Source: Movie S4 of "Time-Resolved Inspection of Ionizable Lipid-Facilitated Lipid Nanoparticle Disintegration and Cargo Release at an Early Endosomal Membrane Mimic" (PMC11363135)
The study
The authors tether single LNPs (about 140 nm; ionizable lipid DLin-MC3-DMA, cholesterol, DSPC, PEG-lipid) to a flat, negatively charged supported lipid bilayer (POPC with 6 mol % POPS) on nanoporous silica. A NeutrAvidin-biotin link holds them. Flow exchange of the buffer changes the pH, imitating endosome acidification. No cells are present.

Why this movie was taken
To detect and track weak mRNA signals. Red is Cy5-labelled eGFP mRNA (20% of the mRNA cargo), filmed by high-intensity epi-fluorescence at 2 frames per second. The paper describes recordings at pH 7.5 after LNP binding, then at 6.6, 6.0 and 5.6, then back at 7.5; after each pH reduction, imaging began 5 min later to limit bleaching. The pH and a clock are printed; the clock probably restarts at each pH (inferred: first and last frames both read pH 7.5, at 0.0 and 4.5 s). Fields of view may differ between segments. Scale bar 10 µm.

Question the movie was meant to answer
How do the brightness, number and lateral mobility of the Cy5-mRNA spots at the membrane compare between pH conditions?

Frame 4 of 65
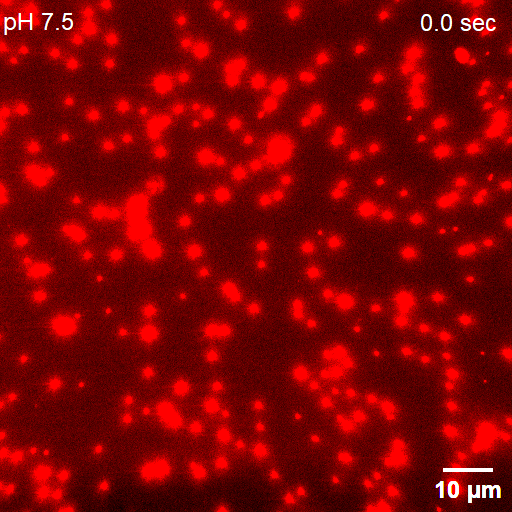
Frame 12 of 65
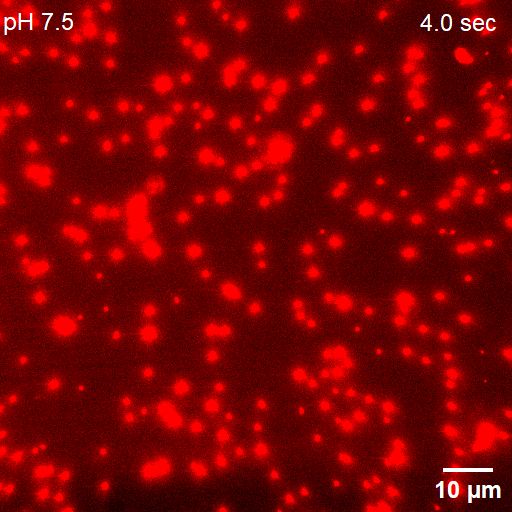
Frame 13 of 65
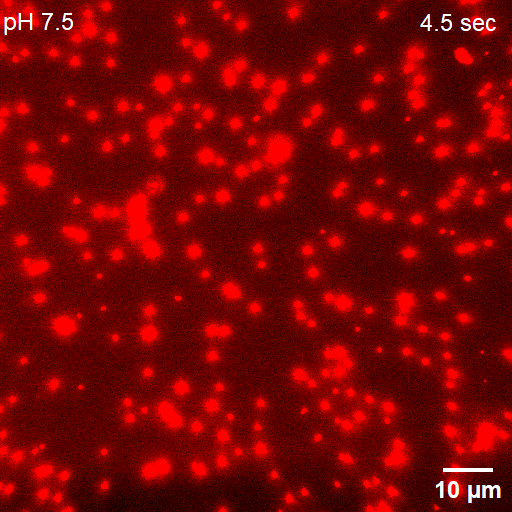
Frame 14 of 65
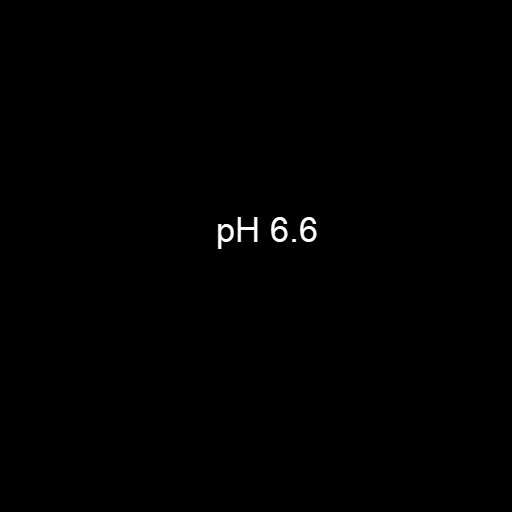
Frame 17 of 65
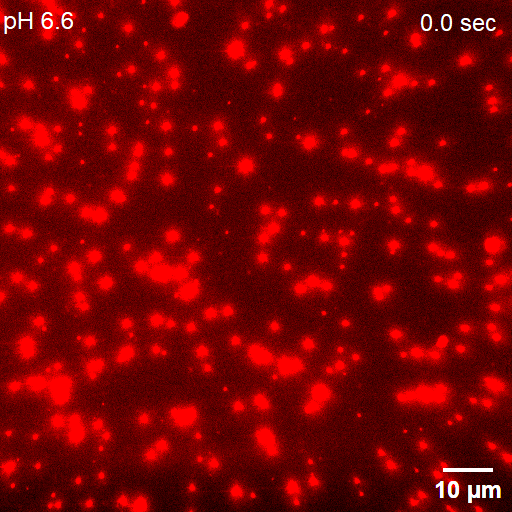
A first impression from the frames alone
Arrest of the loaded LNPs after mild acidification is not undone by neutralization. Frames: bright spots shift about 0.25 µm at the median over 4 s at the first pH 7.5, a few by 1 µm or more. At pH 6.6 the median is about 0.06 µm, and they remain nearly fixed through 6.0, 5.6 and the final pH 7.5. Established: MC3 should lose nearly all its charge again at pH 7.5, so simple electrostatic docking should reverse. Inference: a hysteretic attachment has formed, such as a stalk or partial lipid merger, MC3 transferred into the bilayer, or more NeutrAvidin-biotin tethers gathering during the waits.

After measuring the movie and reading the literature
Acid-pinned lipid nanoparticles mostly stay pinned at neutral pH
Bright mRNA nanoparticles that drift slowly on a model membrane at neutral pH are mostly still after acid exposure and mostly remain still when pH is neutralised; the source paper plots this but does not discuss the failure to reverse, and its cause is untested.

Tests that this finding needs and that these files cannot supply: a neutral hold of equal length, a 7.5-6.6-7.5 cycle, non-ionizable particles, and one particle followed from mobile to arrested to neutral. The cause is therefore untested.

The observation itself is real. Spots with D above 1e-3 µm²/s fall from 63% of 172 at the first pH 7.5 to 9% of 164 at the final pH 7.5. Median 4 s displacement falls from 0.176 to 0.048 µm at pH 6.6 and is 0.043 µm at the end. Fixed images with noise and bleaching read about 0.025 µm, and imposed shifts are recovered, so saturation, drift and bleaching do not explain it. The fall is clear in 3 of 4 brightness classes, not in the largest. Each pH is a single, different field, and neutralisation follows 5.6, so 'after mild acidification' goes beyond the data.

Arrest at 6.6 is also variable. Movie S1 keeps a mobile fraction for five minutes. In Movie S2, 11 of 11 surviving movers slow, and the fraction of 40 tracks moving more than 0.2 µm goes from 20% to none. A later study puts the main drop between 6.5 and 6.0.

Movie S5 is the only other movie that returns to neutral, and it is mixed. Six of 12 bright Cy5 spots, those with the strongest lipid dye and so unfused, stay fixed while weak mRNA in the same frames mobilises. The other six move more after neutralisation, as do 5 of 6 dimmer lipid-dye spots. Fading, loss of neighbouring mRNA or true loosening could each do this. S5 also started near pH 4.5 on another lipid and lasts about 15 s at neutral pH, and its particles were never seen mobile.

I favour, at about 50%, a contact that rearranges in acid and then no longer needs charge. Published work supports changes not undone by neutralisation and lipid insertion at pH 6.5 and below. Tethers to immobile anchors are the main rival (30%). Waiting time alone fits poorly with the flat S1 median, though S1 movers do slow somewhat.

The source paper states the slowing at 6.6, with an electrostatic cause, and plots the persistence in Figure 3f without discussing it; Figure S7 reports that unfused particles stay bound. What remains is a modest point: the stated electrostatic cause does not by itself explain the failure to reverse.

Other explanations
1. NeutrAvidin-biotin tethers gathering with time, or recruited by acid contact, perhaps to immobile anchors: ~30%. For: ~70 biotins per LNP; no neutral time control; S1 movers slow over 5 min (n=19, median 0.27→0.16 µm, p=0.014, partly regression to the mean) and its fraction >0.2 µm goes 25%→17%. Against waiting alone: the S1 whole-population median stays 0.05-0.08 µm for 300 s, and S2 movers slow within about 40-50 s. Inference: with additive tether friction and D_T~2.5 µm²/s, 70 mobile tethers give D~0.04, far above 1e-4; but one tether to an immobile lipid (immobile fraction 0.06) would pin a particle. A check is on a different vesicle system.
2. Fused remnants replacing LNPs among the bright spots: ~12% as main cause. For: cumulative fusion ~62%, dimmer spots at the end, and the main movie has no lipid channel to exclude them. Against: <5% fusion at 6.6, where arrest already shows; 3 of 4 brightness classes; six Rhod-positive fixed LNPs in S5.
3. Slow relaxation (mobility would return after a longer neutral wait): ~6%. Not excluded by the 4.5 s and ~15 s neutral clips.
4. Saturation, drift, bleaching: <2%. Field-to-field variation cannot be excluded for S4 alone.
5. Reversible electrostatics, the authors' account of the 6.6 step: fits the onset, not the persistence.

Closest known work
Nearest result: the source, PMC11363135 (opened), Fig. 3f, is the same measurement with the persistence unremarked.
Nearest other paper: PMC9798854 (opened): untethered MC3 LNPs on an anionic SLB; ~50% of Cy5-mRNA remains after stepwise return to 7.5, read as structural changes 'not reversed upon charge neutralization of MC3'. Same idea, but retention rather than mobility. Left as new: only the explicit statement that bright-particle mobility fails to recover.
PMC12673520 (opened): tethered LNPs, porous-silica SLB, D ~1.8e-3 µm²/s at 7.4, only moderate fall to 6.5, 88% drop at 6.0. Same arrest; no reversal in the passages read; it disagrees with S4 about how much happens by 6.6.
PMC9264317 (opened): lipid insertion strongest at pH ≤6.5; no mobility in the passages read.
PMC8517973 (opened): tether-number friction; no pH step in the passages read.
PMC12130878 (opened): tethered LNPs 7.4→6.0; no mobility reversal in the passages read.
PMC8203622 (abstract only): tight docking as a metastable state before fusion.

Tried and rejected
Saturation or bleaching bias in the main movie: rejected. Drift and flow: rejected. Dimmer spots only: rejected in 3 of 4 brightness classes, not in the largest. Steady arrest with time at 6.6: not seen in the S1 population median; its movers do slow modestly. Following particles S1→S2: different fields (r=-0.05); S2→S3 is one field (r=0.94). S3 shows no further arrest: displacement drifts up slightly (0.9 s 0.040→0.051 µm), probably bleaching noise. My first report called the dimmer S5 spots uncounted; they are now counted as against. Not run: shift-recovery null for S5, exact pH-arrival time in S1-S3. Searches found no LNP mobility-reversal paper beyond those listed.

